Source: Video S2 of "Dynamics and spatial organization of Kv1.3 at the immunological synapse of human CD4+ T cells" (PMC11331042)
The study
The authors put primary human effector CD4+ T cells on a glass-supported lipid bilayer that mimics an antigen presenting cell, and ask where the voltage-gated potassium channel Kv1.3 sits within the contact (the immunological synapse) and how it behaves there.

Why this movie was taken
It is part of the basic description of the channel in live cells. Cells were electroporated with mRNA encoding Kv1.3 tagged with YFP (gray; brighter means more tagged channel close to the bilayer). Unless otherwise specified, the bilayer carries anti-CD3, ICAM1, CD80 and CD58, which are not shown here. Imaging is live TIRF at 37°C, which lights only the thin layer of the cell next to the bilayer, so each cell is seen as its contact face. Six cells are shown side by side in one row. They were filmed within 15 min of meeting the bilayer, when synapses were judged mature by their ICAM1 rings. Frames are 0.3 s apart, for about 1 min (printed clock 0.0 to 58.8 s). No scale bar.

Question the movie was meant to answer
How is Kv1.3 distributed across the contact face of a mature synapse, and does its signal move or change over one minute?

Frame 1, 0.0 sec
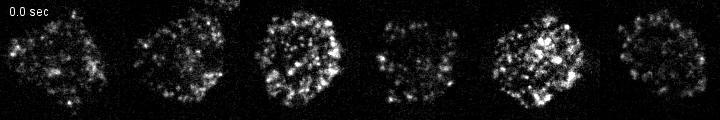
Each of these six effector CD4+ T cells has spread against a bilayer that stands in for an antigen presenting cell, forming a synapse. Anti-CD3 triggers the T cell receptor, CD80 and CD58 costimulate through CD28 and CD2, and ICAM1 binds LFA-1, whose ring marks a mature contact. In T cells generally, receptor signalling empties the ER calcium store and opens Orai channels; Kv1.3 lets K+ out, holding the membrane negative so that Ca2+ keeps flowing in. Where Kv1.3 sits could therefore shape local calcium signalling, and the movie asks whether its pattern is fixed or shifting.

At this moment Kv1.3-YFP is spread across the contact faces as many separate puncta over a dimmer haze, with no single central cluster. Several cells, most clearly the third and sixth, carry more channel toward the periphery, whereas the fifth also has strong patches well inside the contact, irregular and unequal in the close-up. The cells differ in overall brightness, probably because they took up or translated different amounts of mRNA. Puncta could be channel clusters in the plasma membrane, vesicles just beneath it, or membrane pressed closer to the bilayer; one frame cannot separate these, but their motion and lifetime may help.

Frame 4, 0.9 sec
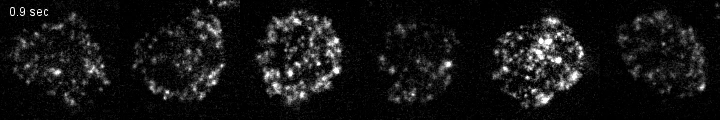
Within a second, the contact face appears to hold Kv1.3 in two kinetic states. In the third cell, two strong patches and several small puncta inside the contact stay almost in place in every frame, changing only slightly in shape and brightness. The peripheral band around them keeps its overall position, but its bright spots are redrawn from one frame to the next. The fifth cell's inner patches and a punctum near the middle of the first also persist, so these are real assemblies rather than noise.

The lasting inner puncta are probably channel clusters held by scaffold or cortical actin, or vesicles lingering beneath the membrane. At the periphery, channels may be diffusing between short-lived groupings, or mobile edge membrane may be moving nearer to and farther from the bilayer; photon noise adds some flicker, particularly in dim cells. No cell shows net movement of channel toward centre or edge, so the overall distribution holds while its local details fluctuate.

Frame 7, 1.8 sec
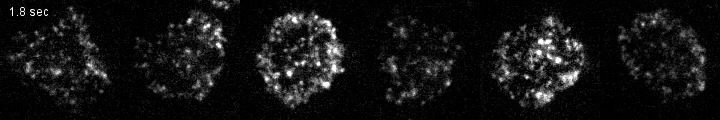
The inner Kv1.3 assemblies are holding position while exchanging or reshaping material at their margins. In the fifth cell, the paired patches, the two strong spots beside them and a small isolated punctum all stay in place. One of those strong spots, however, loses its lower lobe and becomes compact, and a fainter neighbour draws close to the other, then stretches away again. This suggests tethered cores with looser channels or vesicles around them, though overlapping puncta blurred by diffraction could look the same.

Not every bright spot is tethered for long: the fourth cell's strongest edge punctum fades within about 0.3 s. Channels may have dispersed, or a vesicle or fold of membrane may have left the TIRF layer; no spreading halo is clear enough to indicate fusion. Membrane proteins diffusing at typical rates of around 0.1 µm²/s would move a few hundred nanometres per frame, enough to redraw the peripheral pattern. The cell-wide distribution remains essentially unchanged.

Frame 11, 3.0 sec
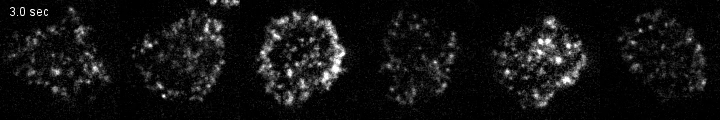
The third cell's periphery is now reorganising as a stretch of edge rather than as isolated puncta. A broad, mottled patch of Kv1.3 beside its margin is replaced, by 2.4 s, by a bright band hugging the edge. That band persists, though it is less even and somewhat dimmer by 3.0 s, while the zone just inside darkens and the outline barely moves.

Random diffusion, which I invoked earlier for the peripheral flicker, does not by itself gather channels into a narrow strip. The edge membrane is probably flattening onto the bilayer or folding over itself as actin remodels the lamella, bringing more channel into the TIRF layer; actin-driven crowding of channels is also possible. A membrane or ICAM1 marker would help tell these apart.

Inside, the same cell's strong patch and neighbouring row of puncta stay in place as they vary in brightness, and the fifth cell's central patches hold too. The inner assemblies are therefore largely independent of this edge activity, and no channel visibly travels between the two zones.

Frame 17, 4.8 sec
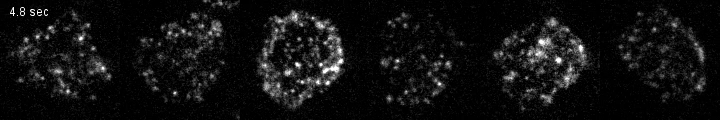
The third cell's edge band proves short-lived: its Kv1.3 is redistributed into a new structure within about 2 s. Bright clumps along that margin loosen into a mottled patch by 3.6 s, redraw as an arch at 3.9 s, then resolve by 4.5 to 4.8 s into a continuous bar slanting inward from the edge. In other T cell synapses, actin flows inward at about 0.1 µm/s at the edge and slows inward, while the lamellipod ruffles in and out of the TIRF layer (PMC4956410). Flow that slow probably cannot carry channels this far, so a membrane fold or ridge changing its closeness to the bilayer fits better, though channel regrouping remains possible.

The sixth cell meanwhile develops a thin, smooth arc of signal along one margin, so such edge remodelling is not peculiar to one cell.

The fifth cell has now lost about a third of its total signal since the start, over rim and interior alike, whereas the first and third have lost under a tenth. Bleaching contributes, but so unequal a loss suggests its membrane has also lifted, unless the cells were lit differently. Its strongest inner puncta still hold their places, as do two beside the third cell's bar, which strengthens the case for local anchoring.

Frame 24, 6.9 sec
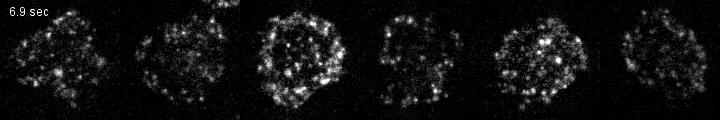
The third cell's margin keeps changing its contact with the bilayer, and its Kv1.3 pattern is redrawn with it. The slanting bar splits into clumps at 5.1 s, gathers into a compact bright patch at 5.4 s, and is a broad, dimmer patch by 6.0 s. Beside it a dark notch in the margin is clear by 6.3 s, then fills between 6.6 and 6.9 s with new elongated bright patches. Refilling within one frame is probably too fast for actin-driven extension, so membrane likely lifted away and settled back. Vesicle fusion is less likely, since the patch formed from existing signal.

The sixth cell's arc beads and is lost by about 6.0 s, so it too was transient.

Deeper inside the third cell, two neighbouring puncta persist, as do the fifth cell's paired spots and strong punctum. A row nearer the third cell's edge mostly disappears by 5.4 s, so my earlier claim of stable puncta there was too broad: lasting anchorage favours the deeper contact.

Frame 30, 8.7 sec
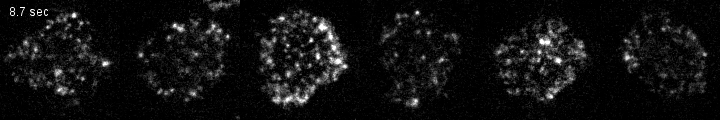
The third cell's active margin goes through another round of remodelling, and its Kv1.3 follows: a dense patch at 7.5 s resolves into a slanting bar with an arch at 7.8 s, scatters by 8.1 s, then becomes a chain of clumps along the edge by 8.7 s. A bar forming again on the same stretch suggests a locally active edge, probably ruffling membrane, rather than random channel encounters.

Brief channel concentrations also form at other cells' edges. In the second cell a spot strengthens from 7.8 s, peaks at 8.1 s, then elongates and begins to divide; the fourth cell's lower edge holds one for about 0.6 s, and the first cell's faint projection gains a bright tip at 8.4 s. Lasting several frames, these exceed photon noise, though small membrane contacts, clustering or arriving vesicles could each explain them.

Inside the third cell, two puncta hold position, but another near the margin is lost by 7.8 s and a deeper patch dims. The fifth cell's pair stays put, so inner anchoring is real but not universal.

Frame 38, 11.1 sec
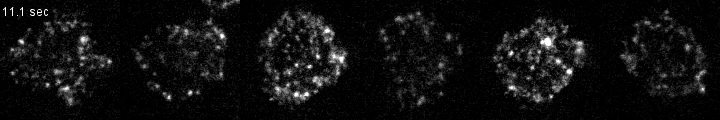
The third cell's margin repeats its remodelling on a neighbouring stretch. Its clumps merge into a nearly continuous Kv1.3 band by 9.0 s, which separates by 9.6 s into a lower bar and patches farther along the edge. The bar is strong at 9.9 s, then breaks up, leaving a dimmer zone with two compact spots by 11.1 s. The fifth cell shows a similar sequence, with a smooth edge strip at 9.0 s that soon becomes beaded. Ruffling or settling membrane probably underlies both, though channels may also regroup within it. The first cell's faint lower projection gains signal, consistent with closer contact or channel entry.

More than a dozen inner puncta in the third cell recur in place through this edge activity, separated from the busy rim by a darker zone. One changes shape and dims while another brightens, so anchoring fixes their position but not their signal. Likewise, the fifth cell's central pair brightens in place from about 10.2 s, perhaps by recruiting channels or moving closer to the bilayer; no puncta visibly travel in to feed it.

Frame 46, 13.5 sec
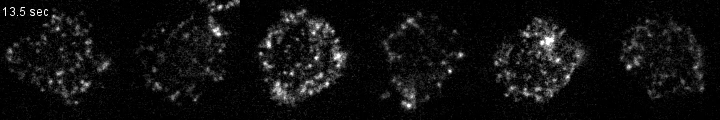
The fourth cell is shifting its Kv1.3 toward its margin. At 11.1 s its channel is mostly an interior haze with scattered puncta; from 12.0 s one end gains a diffuse patch, which by 13.5 s is a bright cluster at the tip, while the middle darkens. Building over about 1.5 s, this outlasts the usual edge flicker. Membrane probably lifts in the middle and settles at the tip, though channel drift toward the edge is possible.

The third cell's edge keeps cycling: a thick bar at 12.3 s thins to a continuous rim by 13.2 s, then breaks up. In the sixth cell, a marginal cluster gathers by 12.6 s, stretches into a streak and fades, beside a gap where the membrane has probably lifted.

The third cell's inner puncta stay in place again, but one assembly resolves into two spots by 13.5 s, suggesting that some are groups of smaller units. The fifth cell's bright pair also holds, with more signal around it.

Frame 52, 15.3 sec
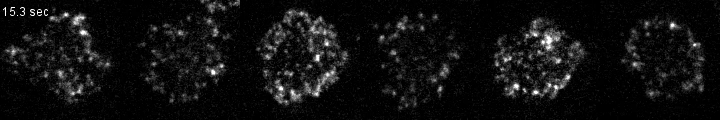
The fourth cell undoes the cluster at its tip but stays weighted toward its margin. The tip's Kv1.3 becomes compact at 13.8 s, dims from 14.4 s and is largely gone by 15.0 s, so that build-up was a local episode of a few seconds. The middle stays dim, however, and averaged over the contact the rim remains about 1.8 times as bright as the interior. Membrane withdrawing from the bilayer or a loosening cluster could explain the tip; a slightly lifted centre could explain the rest.

The sixth cell's marginal gap stays open until about 14.4 s, then fills with puncta by 15.0 to 15.3 s, which supports membrane lifting and resettling. The third cell's edge clumps blur into a broad patch by 14.4 s, then resolve into another slanting bar at 15.3 s, so this stretch remains an active edge.

Inside the third cell, one long-lived assembly stretches at 14.4 to 14.7 s, then becomes compact and bright without leaving its place, while its neighbours hold but stay dimmer. Channels or subunits of a group probably rearrange around a tethered site.

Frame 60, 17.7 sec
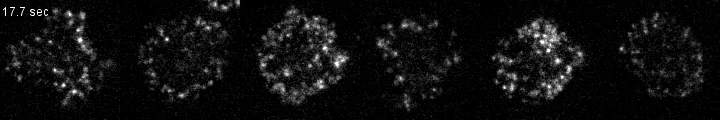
The third cell's active edge relocates along the margin, and its Kv1.3 pattern is rebuilt there. The slanting bar opens into an arch at 15.6 s, condenses into a compact patch by 16.2 s, then spreads into a beaded rim by 16.8 s and dims. Meanwhile a neighbouring stretch brightens by 16.2 s and stays strong, though changing shape, to 17.7 s. Each patch of lamella probably touches down or ruffles in turn; no channel visibly travels between the two.

The cell's brightest inner assembly elongates at 16.2 s, then loosens into dimmer spots in place, reversing its earlier compaction, while a nearby pair becomes one broader, brighter spot. The fifth cell's central patches likewise resolve into separate puncta without leaving the area. Inner sites thus probably retain groups of channels or vesicles whose packing varies.

The sixth cell's brightest marginal puncta weaken by about a quarter between 15.6 and 17.7 s, although the cell stays rim-weighted. Dispersal or lifting membrane could explain so quick a loss; bleaching alone would not, since other cells keep bright puncta.

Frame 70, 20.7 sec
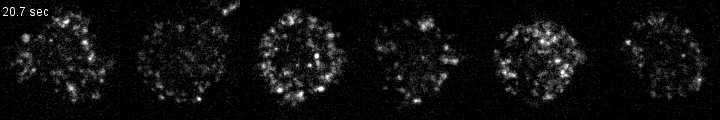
The third cell keeps a Kv1.3 assembly tethered deep in the contact while its packing or closeness to the bilayer varies. The assembly is dim at 17.7 s, bright and compact by 18.3 s, drawn out at 19.2 s, then compact and brightest from 19.8 s, all in one place. Small neighbours below it also hold position, whereas a punctum nearer the margin is gone by 18.3 s. With no spreading halo or visible incoming puncta, regrouping around an anchor or vertical movement of a held vesicle fits better than fusion.

Around it, the margin's bright clump disperses by 18.6 s, and a bar forms on a neighbouring stretch at 19.2 s before breaking into spots. The fourth cell gains edge clusters by 20.7 s, probably as membrane settles there.

The fifth cell, inner-rich at the start, is now turning rim-weighted: its rim is about 1.25 times as bright as its interior, against 0.8 at 0.0 s. Since about 13 s the rim has barely changed while the interior has lost about a fifth, and the central patches blur into a mottled area from 18.6 s. Central membrane lifting or loss of inner channel would fit better than bleaching alone. One compact inner punctum nevertheless keeps its place, so the emptying is selective. No channel is seen crossing from centre to edge.

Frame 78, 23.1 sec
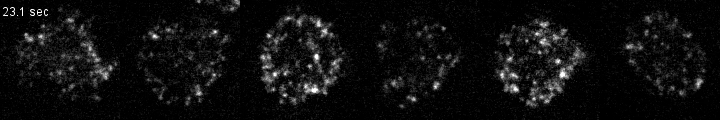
The fifth cell holds Kv1.3 at discrete inner sites even as its interior empties. One compact punctum stays in place for the whole 2.4 s, strongest around 21.9 s and dimmer by 23.1 s. Nearby, a paired spot flares at 21.0 s, loosens, partly re-forms at 22.8 s and then spreads again. A tethered vesicle or small channel cluster could explain the first, a looser group of channels the second. Closer to that cell's margin, a cluster loosens, draws out into a broad band at 22.8 s and becomes compact again by 23.1 s, probably as membrane there moves against the bilayer.

The first cell meanwhile loses much of the signal along its whole lower margin, which falls by about 40% from its level at 19.5 s and leaves a few isolated puncta. A stretch of lamella has probably lifted off or retracted, since the rest of the cell stays bright.

The third cell's anchored assembly joins a short chain of puncta at 21.6 to 21.9 s, but its main spot does not travel. The fourth cell's upper edge cluster fades by 22.8 s, so that build-up was also transient. Visible exchange thus remains local.

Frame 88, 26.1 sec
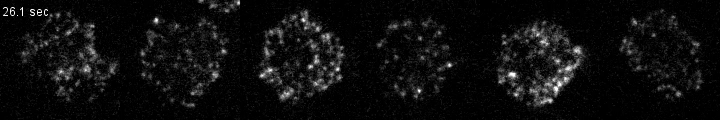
The fifth cell shows anchored and changeable Kv1.3 side by side. Its compact inner punctum stays in place throughout, dimming at 24.0 s, recovering by 24.6 s and dimming again by 26.1 s. That recovery argues against bleaching and fits a held cluster or vesicle varying in packing or depth. A patch deeper inside also keeps its site while changing shape, but two smaller puncta fade by about 25.2 s, so not all inner assemblies are equally durable.

Only a short distance away, the cell's margin separates into spots at 23.7 s, gathers into a nearly continuous band by 25.2 s, then breaks into clumps and a narrower, beaded rim. Membrane flattening and ruffling probably drive this, though local channel crowding could contribute. The rim as a whole has brightened slightly since about 20 s while the interior has dimmed, so it is now some 1.7 times as bright; a brightening rim cannot be bleaching.

The first cell's lower margin reaches its faintest at about 24.0 s, close to background, while a faint rounded lobe spreads outward on another side. By 25.5 to 26.1 s the lower margin is refilling and the lobe has lost signal, consistent with stretches of lamella lifting and touching down in turn. Its bright row of marginal puncta also disperses, without visible channel transport between them.

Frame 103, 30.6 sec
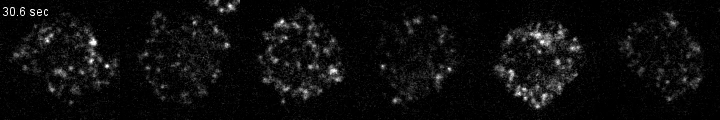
The fifth cell's margin keeps rebuilding its membrane contact while Kv1.3 just inside stays anchored. Its beaded rim gives way at 27.0 s to a small loop of signal beside a narrow streak. By 27.6 s the loop has broken up, and the stretch becomes a broad, mottled band by 28.2 s. A compact patch stands out at the edge at 30.0 s but has mostly dispersed by 30.6 s, leaving this margin dimmer. The loop could outline a fold or a small lifted area of membrane; it does not spread as a fusing vesicle's signal would be expected to.

The neighbouring inner punctum stays in place throughout, dimming at 27.6 and 29.1 s and recovering each time, so it has now outlasted several rounds of edge remodelling. A second, deeper assembly also holds position.

The third cell shows the same split: an edge cluster condenses by 30.0 s and then weakens, while an inner pair keeps its site until about 29 s before losing contrast. Even anchored assemblies thus differ in lifetime, and neither cell shows channel streaming toward its centre.

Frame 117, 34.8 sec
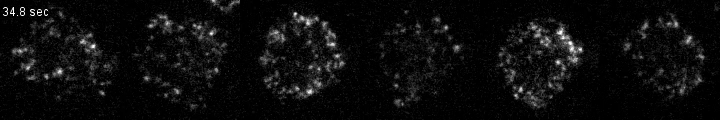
The fifth cell shifts its membrane activity from one margin to the opposite one, and its brightest Kv1.3 follows. Scattered marginal signal lines up by 32.1 s into a beaded chain hugging the edge, shortens to a streak by 32.7 s, then breaks into separate puncta and dims. The opposite margin strengthens from 34.2 s into a bright row. No channel is seen crossing the contact, and diffusion would be too slow to carry it that far, so each margin probably flattens or ruffles independently.

Between them, one compact inner punctum keeps its site throughout and is brightest around 34.2 s, whereas a smaller one deeper in is lost by 32.1 s and the patch above it loosens into a dim cluster. Tethering is again selective.

The third cell's brightest inner punctum peaks at 32.4 to 33.0 s and then loses almost half its signal by 34.8 s, but it stays at the same site, so it has weakened rather than left. The first cell loses its lower margin again from about 31.5 s, while the inner puncta beside it hold, which fits lamella withdrawing from around an anchored interior. The fourth cell's two intense edge spots at 33.3 s have gone or faded by 34.2 s, too brief to count as lasting recruitment.

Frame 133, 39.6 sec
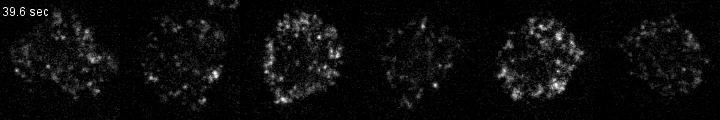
The third cell extends its contact at one lower corner, and the Kv1.3 there shows new membrane meeting the bilayer. A bright spot appears just outside the former rounded margin by 35.7 s. By 37.2 s a broad, mottled band fills a straight, oblique edge behind it, then separates into clumps by 38.7 s and mostly dims, leaving a bright cluster at the corner. An outline change this quick fits lamella settling faster than channel transport, though actin-driven protrusion may contribute. Unlike earlier edge patterns, the new outline lasts to 39.6 s.

Deep in this cell, one punctum keeps its site throughout, sharp at 36.3 and 38.1 s but faint by 39.6 s, and a dimmer neighbour also recurs in place, so the dim middle still holds anchored channel.

The fifth cell's bright marginal row weakens while lower edge clusters strengthen around a darker centre. The sixth cell's beaded arc, present from 35.7 to 37.2 s, breaks up by 38.1 s. Both fit local, reversible edge contact rather than flow across the synapse.

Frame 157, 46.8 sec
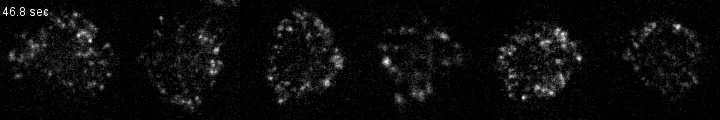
The fourth cell now carries more Kv1.3 in its interior than at its rim. Its rim has dimmed since about 34 s, and between 39 and 42 s its diffuse inner haze brightens by about 40%, so the rim falls to roughly 0.8 of the interior. Central membrane settling, or an intracellular pool coming near the bilayer, could do this. Edge clusters still brighten sharply between 45.6 and 46.8 s as notches divide its outline into lobes, probably by local lifting and touchdown.

The third cell shows one of its strongest edge events: clumps along one flank gather from 43.8 s into an intense bar hugging the margin by 45.3 s, which breaks up by 46.2 s. Elsewhere its oblique corner dims and rounds by 42.0 s, then partly returns, so that extension is not stable.

The fifth cell holds Kv1.3 at inner sites while rebuilding its nearby margin. A punctum beside its dark centre keeps its place, nearly vanishing at 44.4 s but recovering by 45.6 s, which fits a tethered cluster or vesicle varying in packing or depth. At the lower edge, a broad patch becomes compact by 40.8 s, disperses by 44.4 s, then re-forms as an arc and by 46.8 s a curved streak, probably membrane folding or resettling. The sixth becomes more rim-weighted from 44.4 s, without visible outward streaming.

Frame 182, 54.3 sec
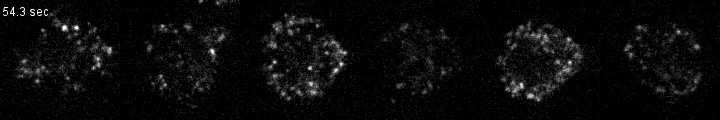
The fifth cell reshapes its lower margin while one Kv1.3 punctum just inside it stays tethered. The curved streak there rounds into a patch by 48.0 s and fades to mottled signal by 49.2 s. From 51.9 s the margin is straighter and oblique, and a beaded chain of channel lines it by 53.1 s, partly merging into a band by 54.3 s. Lamella lifting and resettling along a new edge probably explains this, with channel regrouping possible. The punctum keeps its site throughout, dimmer at times but recovering, whereas the larger assembly above it loosens and only intermittently tightens, so its anchorage looks weaker.

The fourth cell keeps making short-lived edge clusters, at 50.1, 51.0 and 51.9 to 52.2 s, around an interior haze that stays brighter on average than its rim. The sixth cell loses most of its rim weighting: its rim, nearly twice as bright as the interior at 46 s, is only about 1.2 times by 51 to 54 s, so even a peripheral distribution can flatten within seconds.

The third cell stays rim-weighted, at about twice its interior. A bright streak forms along its lower margin at 51.6 s and condenses into a cluster by 53.4 s, another brief touchdown or fold, while some inner puncta hold. No channel visibly streams between centre and edge.

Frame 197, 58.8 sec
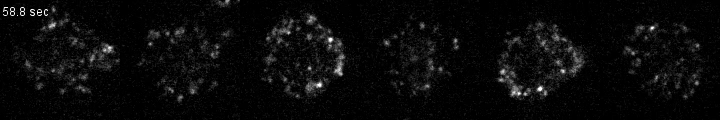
The fifth cell dismantles the Kv1.3 chain along its oblique margin while channel just inside its pointed end stays tethered. Clusters at that end are strong at 55.2 to 55.8 s, spread into a diffuse patch by 56.4 s, then give way to a thin arc at the tip. The lower edge dims by 57.3 s but regains compact spots by 58.2 s, so lamella there probably lifts and resettles again. A bright shoulder spot at 55.2 s fades within about 2 s without a spreading halo. Beside all this, the inner punctum keeps its site; it has been there since 0.0 s.

The third cell stays rim-weighted, with a continuous edge strip at 58.8 s, while a deep punctum recurs in place.

Across the minute no lasting central cluster forms. The third and fifth cells end with rims about twice as bright as their interiors, the sixth less so, while the fourth ends brighter inside. In all six, the marginal pattern is largely redrawn within about 3 s, whereas many inner puncta persist for much longer. Because a small T cell is probably nearly isopotential, Kv1.3 could support Ca2+ entry despite this reshuffling; the movie does not measure channel activity.

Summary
The T cell receptor, costimulatory receptors and LFA-1 engage bilayer ligands to build the synapse. In T cells generally, Kv1.3 keeps the membrane negative and so sustains Ca2+ entry (PMC3940720). At 0.0 s, tagged channel forms many puncta over a dim haze; the third and sixth cells favour the periphery, while the fifth is brighter inside. Two kinetic zones then coexist in every cell. At the margin, patterns are redrawn within 0.3 to 3 s: the third cell repeatedly forms bars, bands and clumps (2.4 to 17.7 s, again at 45.3 s), the fourth gains and loses edge clusters, and the first loses its lower margin at 24.0 s, regains it and loses it again from 31.5 s. Membrane touching down or lifting, together with diffusion, probably drives this. Inside, more than a dozen puncta in the third cell recur in place, and one in the fifth lasts the whole minute; these are probably tethered clusters or vesicles. The balance also shifts slowly: the fifth cell turns from inner-rich to rim-weighted, mostly by 25 s, while the fourth turns from rim-weighted to brighter inside by about 42 s. All six cells lose roughly half to two thirds of their signal, through bleaching, channel loss or membrane lifting.

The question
Kv1.3 occupies the contact as scattered puncta and haze, without a lasting central cluster. The third cell stays rim-weighted throughout (about 1.5 to 2.3 times its interior); the sixth usually is, but nearly evens out at 51 to 54 s; the others vary. A peripheral preference agrees with other work placing Kv1.3 mainly in the distal synapse (PMC13222920). The signal clearly changes: after 3 s the local pattern correlates with itself at only 0.12 to 0.22 at the margins, against 0.24 to 0.67 inside. Movement is answered only partly. No streaming is obvious by eye, and marginal spots move both ways, but averaged over the minute the marginal pattern drifts slightly inward in five of six cells, by about 0.4% of the contact width per second. TIRF cannot separate lateral movement from changing membrane depth, and without the ICAM1 ring shown, synaptic zones cannot be assigned exactly.

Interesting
First, long-lived inner puncta sit beside a margin that forgets its pattern within seconds; the fifth cell's compact punctum is present from 0.0 to 58.8 s, dimming and recovering. They could be scaffolded clusters, held vesicles or channel awaiting internalisation or shedding. I am confident of their persistence, but not their identity. Surface-only labelling with a pH-sensitive tag and endosome markers would test this.

Second, the slight inward drift at the margin would, if the contacts are about 10 µm wide, be near 0.04 µm/s, close to lamellar actin flow in other T cell synapses (PMC4956410). Actin may carry some channel or membrane inward beneath the flicker. Confidence is low to moderate: the sixth cell shows none, and individual spots show it clearly only in the fourth and fifth. An F-actin reporter, a membrane dye and actin inhibitors would separate transport from ruffling.

Third, the fifth and fourth cells rebalance in opposite directions. From 13 to 25 s the fifth's rim brightens while its interior dims, and from 39 to 42 s the fourth's interior brightens, so bleaching cannot explain either alone. Central lifting or settling, redistribution, or internal pools approaching the bilayer could. One cell each makes this tentative; longer recordings with ICAM1 and membrane markers would test it.

